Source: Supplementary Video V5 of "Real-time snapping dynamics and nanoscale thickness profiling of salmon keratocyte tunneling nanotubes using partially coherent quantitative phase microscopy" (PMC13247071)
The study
The authors use label-free quantitative phase microscopy to measure the height and shape of tunneling nanotubes (TNTs), long thin membrane protrusions linking cells, and to follow them over time in live keratocytes (skin epithelial cells) migrating from Atlantic salmon scales.

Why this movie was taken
It is one of a set of time-lapse phase movies used for TNT measurements. Untreated primary cells on a silicon wafer, cultured at 12 °C, 60×/1.2 NA water immersion objective. There is no fluorescent marker: colour is optical phase delay in radians (bar, about -1 blue to 7 dark red), which rises with thickness and refractive index. Abrupt colour jumps in thick cell regions can be phase-wrapping artefacts. Each frame is reconstructed from five phase-shifted interferograms, without background subtraction. Single panel; scale bar 30 µm. The clock runs 00:00 to 04:23 over 264 frames, probably min:s (about 1 s per frame), though the text also gives a 600 ms interval.

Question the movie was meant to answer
How do the TNTs between migrating keratocytes behave over time, and does their phase (height) change?

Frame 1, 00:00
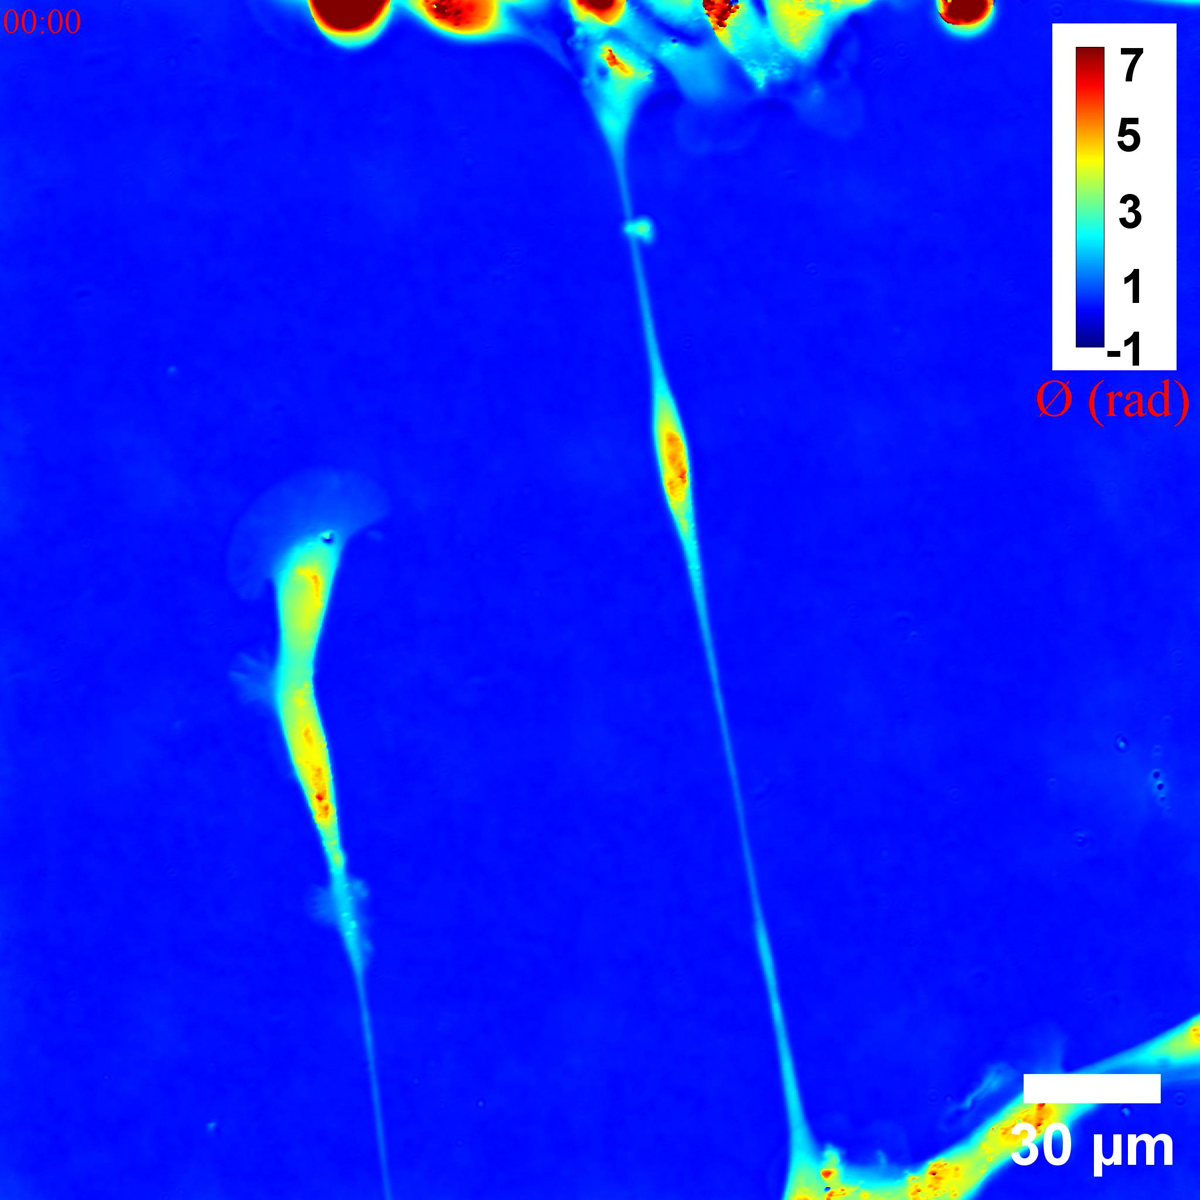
Salmon scale keratocytes crawl by polymerizing actin at a broad, flat lamellipodium while myosin contraction pulls the body forward. Cells that separate can stay joined by thin membrane bridges. In other cell types, tunneling nanotubes are actin-supported, hang above the substrate (PMC9551289) and can carry vesicles or organelles. With no label, optical phase here reports thickness combined with refractive index, so the movie can test whether a bridge thickens, thins or moves material, but not its actin content or whether its ends are open.

At the start, a bridge system roughly 220 µm long links the cell cluster to an elongated cell at the opposite end. It runs almost straight and flares into a cone at each end, as expected for membrane under tension. The bridge is not uniform: a spindle about 40 µm long reaches the phase of nearby cell bodies, so it is probably a stretched cell linking two separate bridges, although a large cargo bulge is possible. Keratocytes without substrate adhesion are known to bridge separated cells in fish-scale sheets (PMC8918985). A small nodule sits between the spindle and the cluster. On the long segment beyond, a shallow swelling lies about 105 µm from the spindle, where the thread begins to widen toward the far cell, whose margin carries thin ruffles.

The neighbouring keratocyte is polarized, with a thin lamellipodial fan in front and a long tail behind, probably a retraction fibre or another bridge.

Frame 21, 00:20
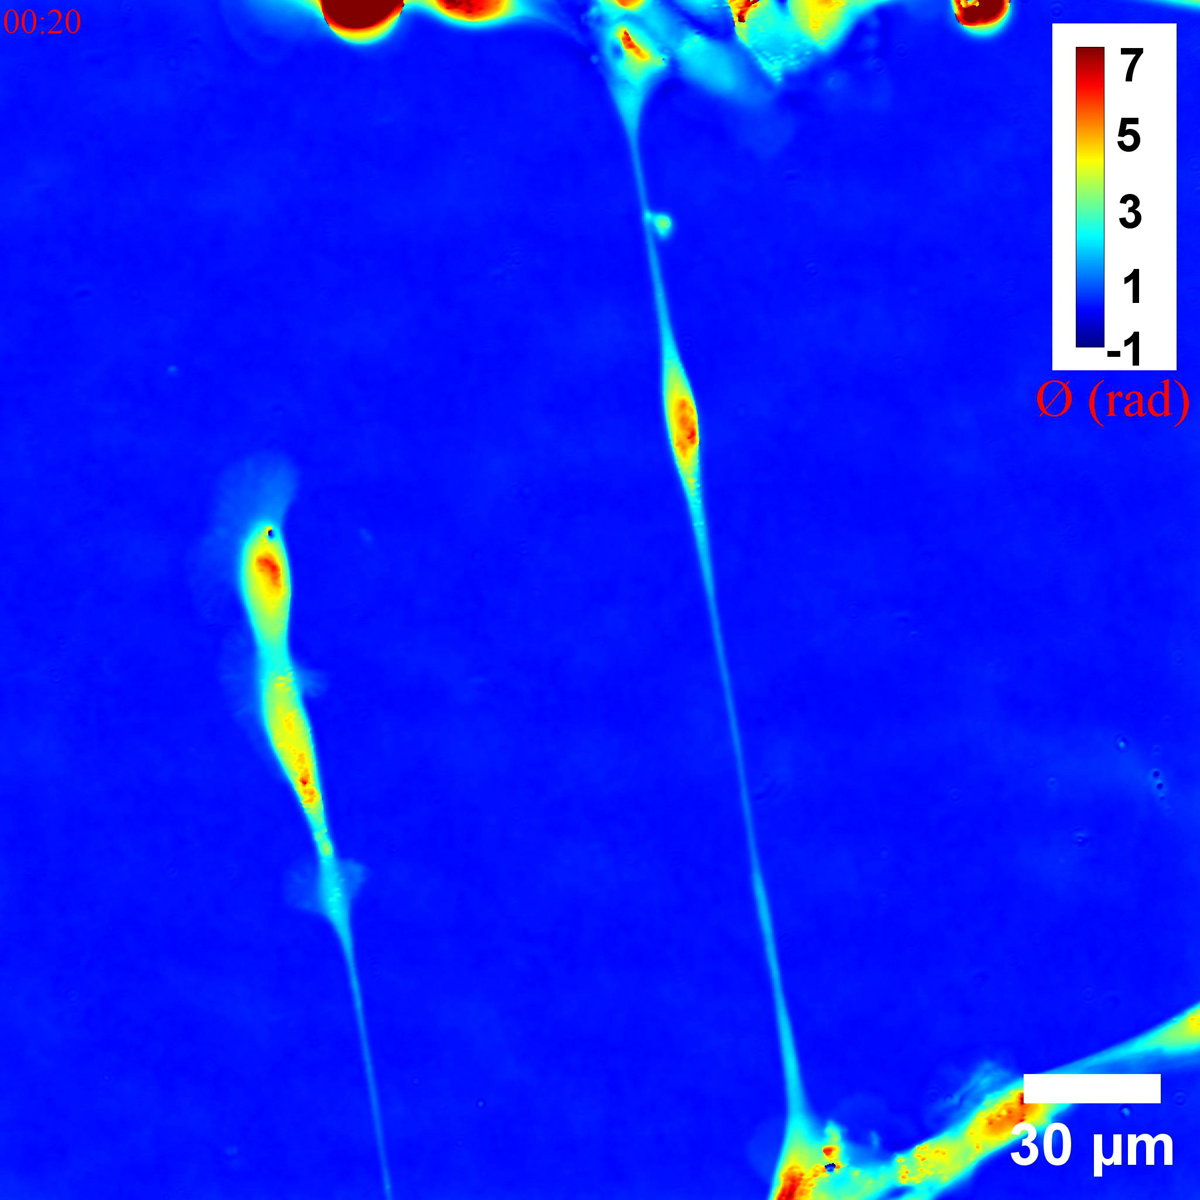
The cluster is hauling the bridge toward itself. The cluster's cone withdraws about 6 µm and the spindle follows by about 8 µm, closing on the slower nodule while keeping its shape and phase, which favours a stretched cell moving as a unit over dispersing cargo. Cluster pull can explain most of this motion; the rest may be crawling or local contraction. The shallow swelling on the long segment travels with the spindle and gains a few µm on it, so this is one piece of thread translating, not new cytoplasm spreading from the far cell. The stretch appears beyond the swelling, where the distance to the far cone grows by about 5 µm and the thread's phase begins to fall, from about 1.5 to 1.2 rad above background. At that foot, phase climbs as thick cell body enters, and a faint lamellipodium spreads beside it.

The neighbouring keratocyte loses one flank of its fan and swings toward the other. Its front body compacts and gains phase, as expected if contraction thickens it. Ruffles now flank both sides of its waist, so this may be two cells in tandem rather than one.

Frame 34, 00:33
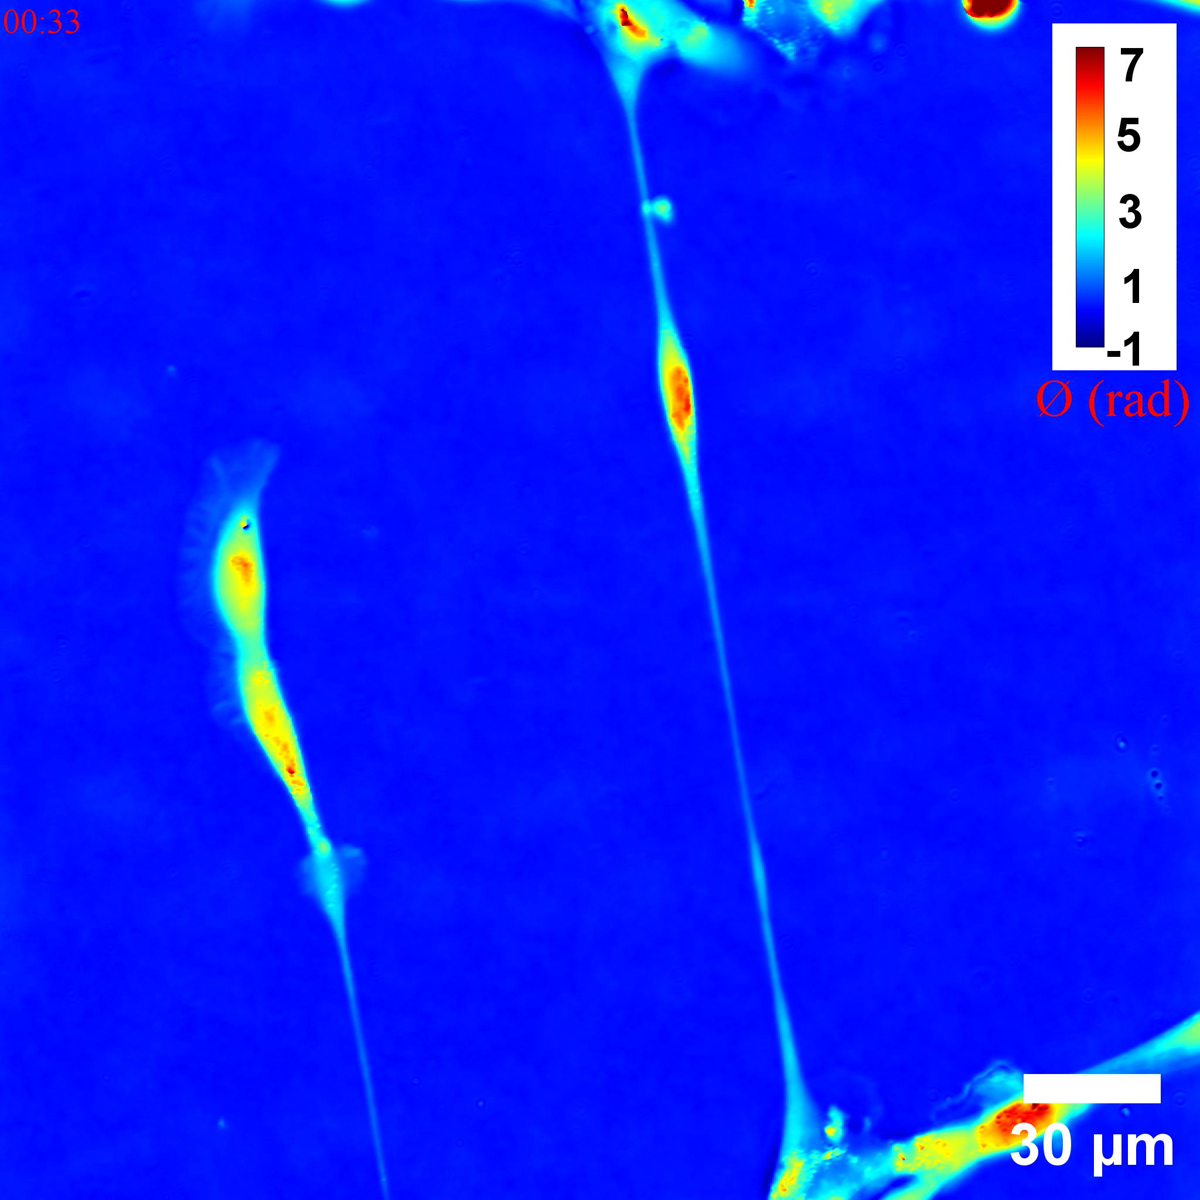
The bridge keeps being drawn out as the cluster withdraws another 5 µm toward the edge of the field while the far foot moves only about 2 µm. The nodule rides about 3 µm with the cluster. The spindle travels about 6 µm the same way, nearly keeping pace with the cluster and still gaining on the nodule, so pull from the cluster explains most of its motion and little is left for crawling or local contraction. Its compact, high-phase core persists, and the swelling on the long segment follows by about 5 µm. The added length appears beyond the swelling, toward the far cone, and the thread there falls to about 1.0 rad above background, as expected if it is being stretched or drained.

At the foot, thick cell body gives way to thinner cytoplasm, reversing the earlier rise, while a dense cell body advances nearby, its ruffle curling up. Material is probably redistributing, partly out of view.

The neighbouring keratocyte turns away from the bridge. Its fan narrows, lamellipodium spreads along the outer flank, and the inner waist ruffle disappears, as expected when protrusion concentrates on one side. Its front body loses some phase, so the earlier compaction was transient.

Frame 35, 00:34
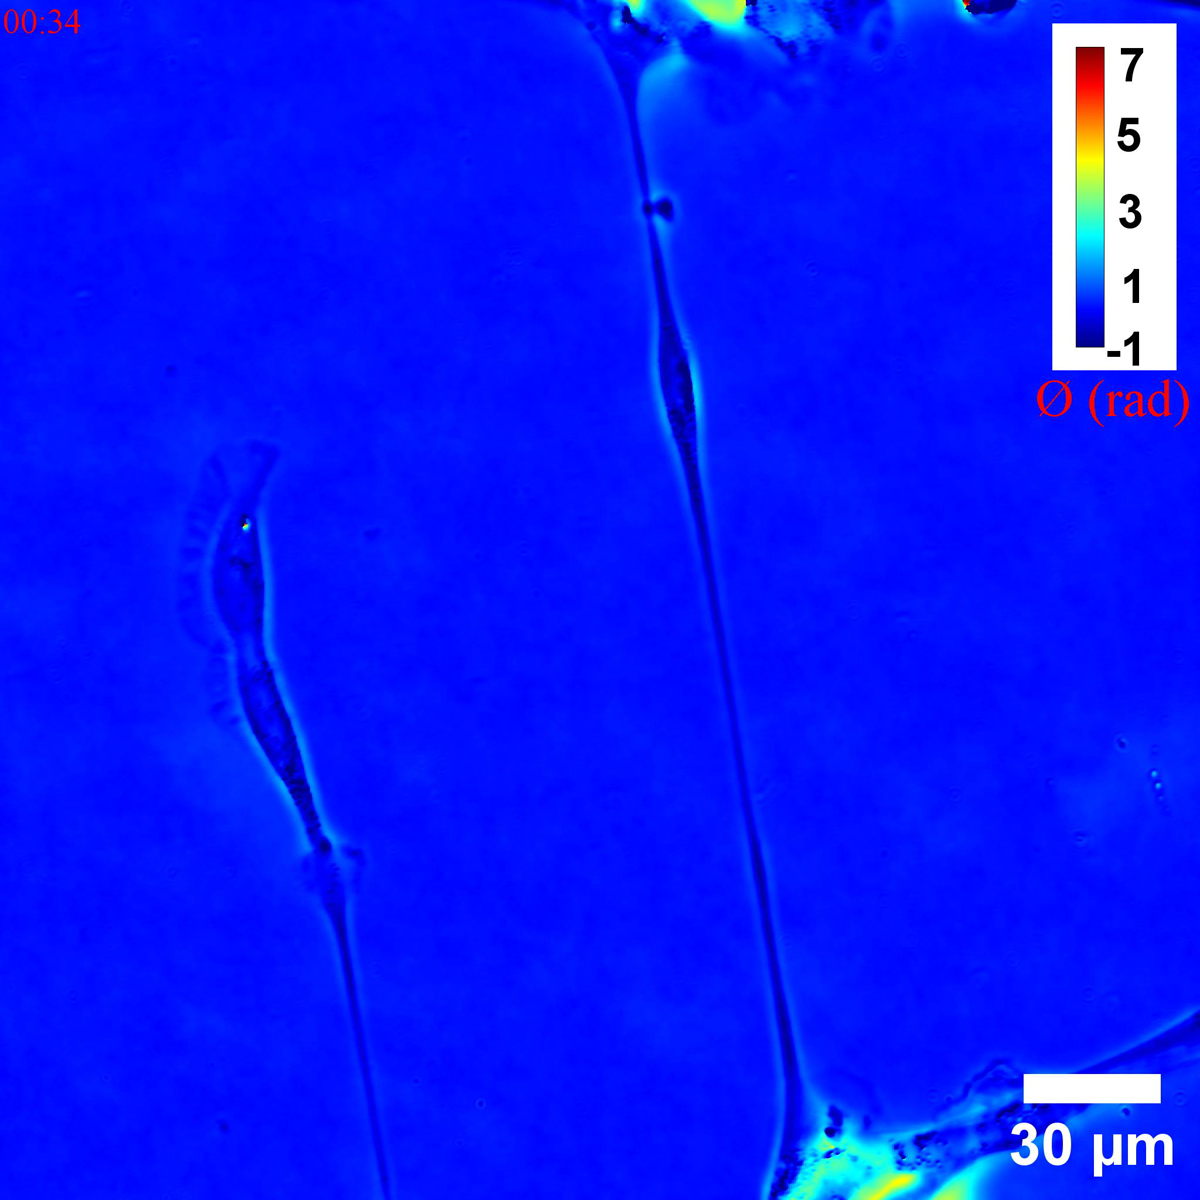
The cells did not visibly change over this second. The bridge still joins both ends, and its nodule, spindle and conical feet keep their positions, as do the neighbouring keratocyte's fan and the curled ruffle near the far foot. Phase drops at once in the bridge, the spindle and the unconnected neighbour, with halos along their edges. Cells cannot lose that much volume or dry mass in a second while keeping their outlines, so this is almost certainly a failed phase reconstruction, and bridge height cannot be read here.

Fine texture survives. Granules, probably organelles or vesicles, fill the spindle and extend into its taper toward the far cell, which modestly favours a stretched cell, though packed cargo could look similar. The neighbour has two granular bodies separated by a smoother waist, compatible with two cells in tandem.

The earlier rises and falls in phase at the foot and in the neighbour's front body are less secure as thickness changes, since reconstruction errors could have contributed.

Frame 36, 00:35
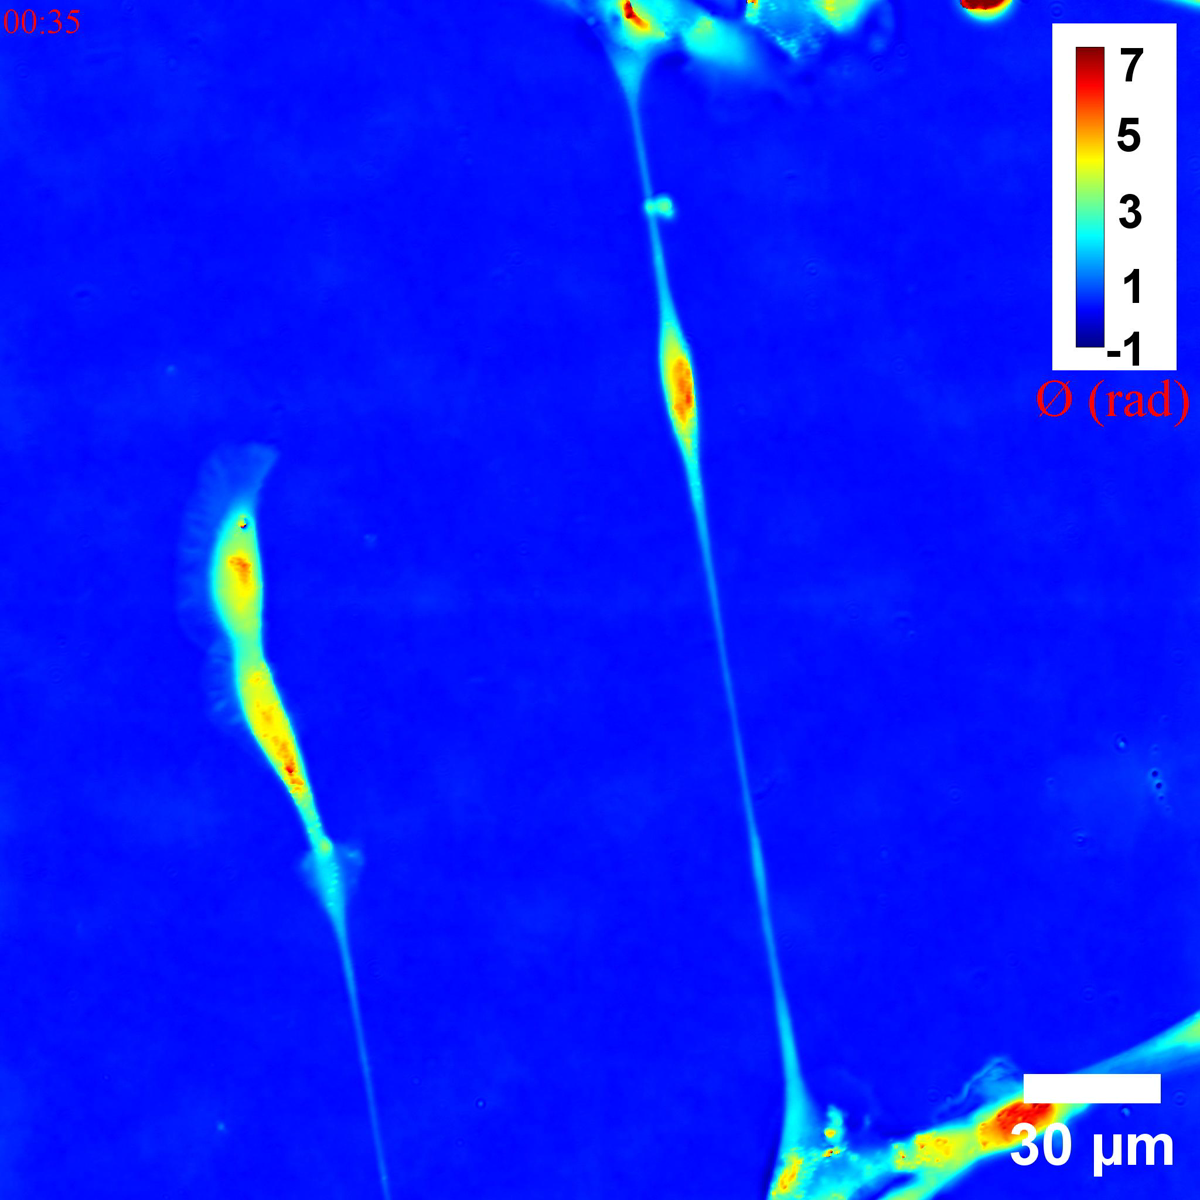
The cells themselves again stay put, while phase returns in the bridge, the spindle and the unconnected neighbour together. Their outlines match those of a second earlier, so the preceding drop was a failed reconstruction and the bridge neither emptied nor refilled.

With phase readable again, the bridge remains continuous and uneven. It is thinnest between the spindle and the swelling, at roughly 0.6 rad above background. The swelling itself reaches about 1.4 rad some 100 µm from the spindle; the thread narrows again beyond it to about 1 rad and then rises gradually into the far cone. This fits membrane under tension being drawn out of a wide base, with a lump of cytoplasm or membrane caught along it. The spindle keeps a compact core near 5 rad that fades into both tapers, comparable to the neighbour's cell bodies. That favours a stretched cell, with the core probably its nucleus and perinuclear organelles, though no marker shows this.

The neighbour has two dense regions joined by a lower-phase waist, which still suits two cells in tandem. Near the far foot, thin cytoplasm separates a thick body at the cone's base from the denser one beneath the curled ruffle.

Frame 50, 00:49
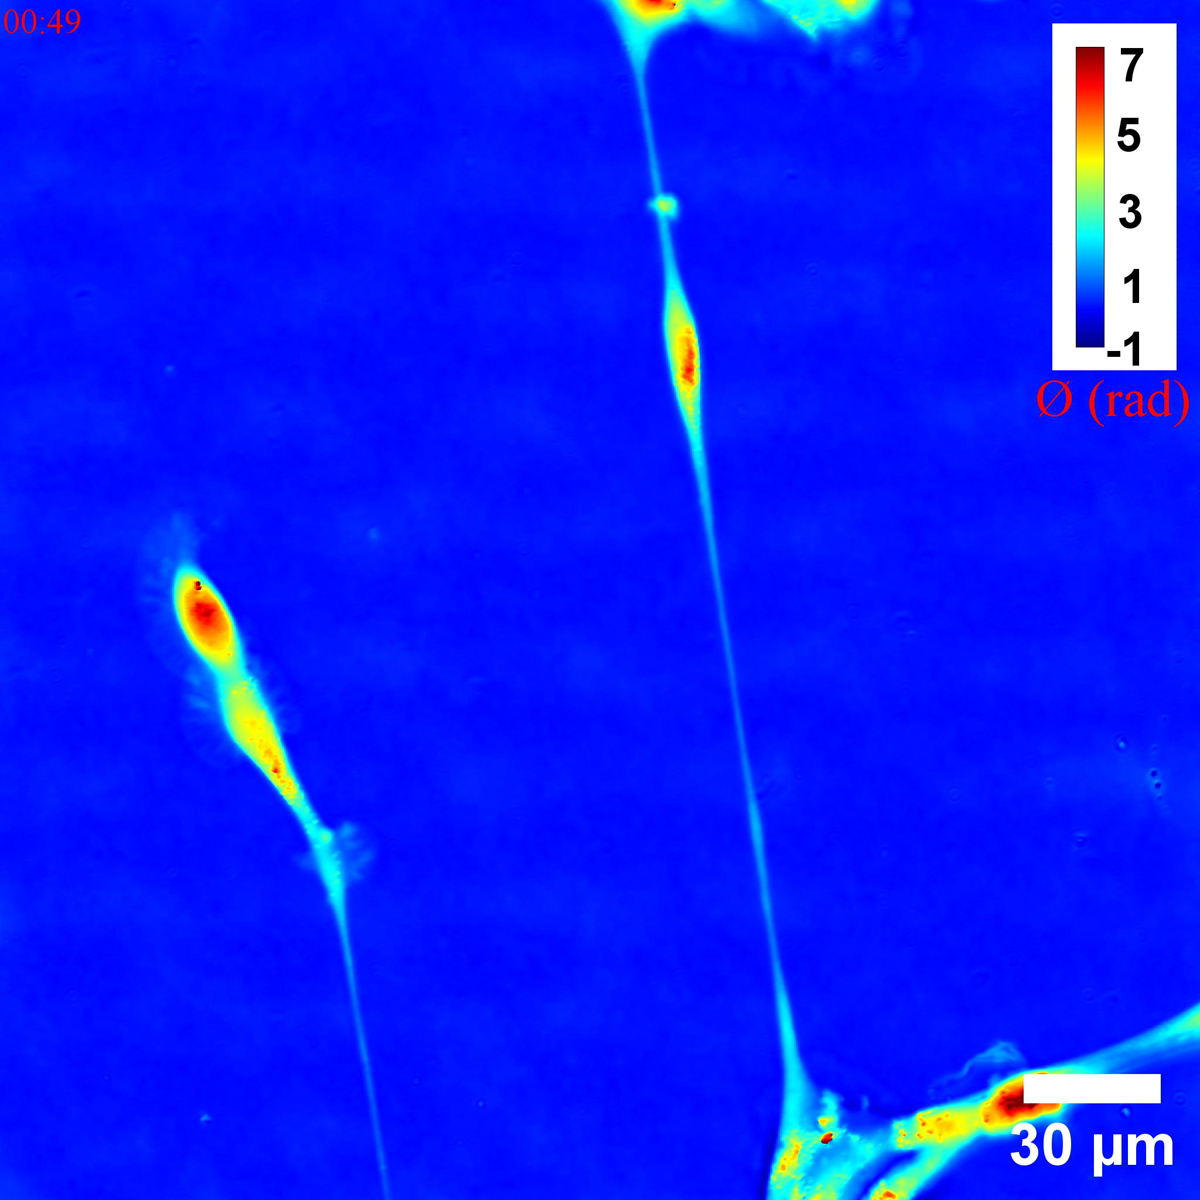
The neighbour's front cell abruptly loses its grip and contracts. Its fan holds until about 00:38, then collapses between 00:39 and 00:43. Its body shortens and swings outward, and its core recoils about 13 µm while rising from near 5 to about 6.5 rad, so the same contents probably become shorter and taller. This rise persists while the spindle barely changes, so a global reconstruction error is unlikely. Adhesion failure releasing elastic tension, with myosin contraction, is a likely cause. The waist and rear body swing too, but the tail stays anchored. Only a faint fringe of lamellipodium remains in front, while ruffles spread along the waist.

On the bridge, the spindle moves another 6-7 µm, matching the cluster's own withdrawal, while the nodule hardly shifts. The nodule is therefore the part that lags, probably because it is attached to the substrate, and the spindle is carried past it by cluster pull. The swelling keeps its distance of about 102 µm behind the spindle. Beyond it the thread thins further, to about 0.7 rad above background.

At the far foot, a gap opens beneath the thin cytoplasm as a thicker process separates from it.

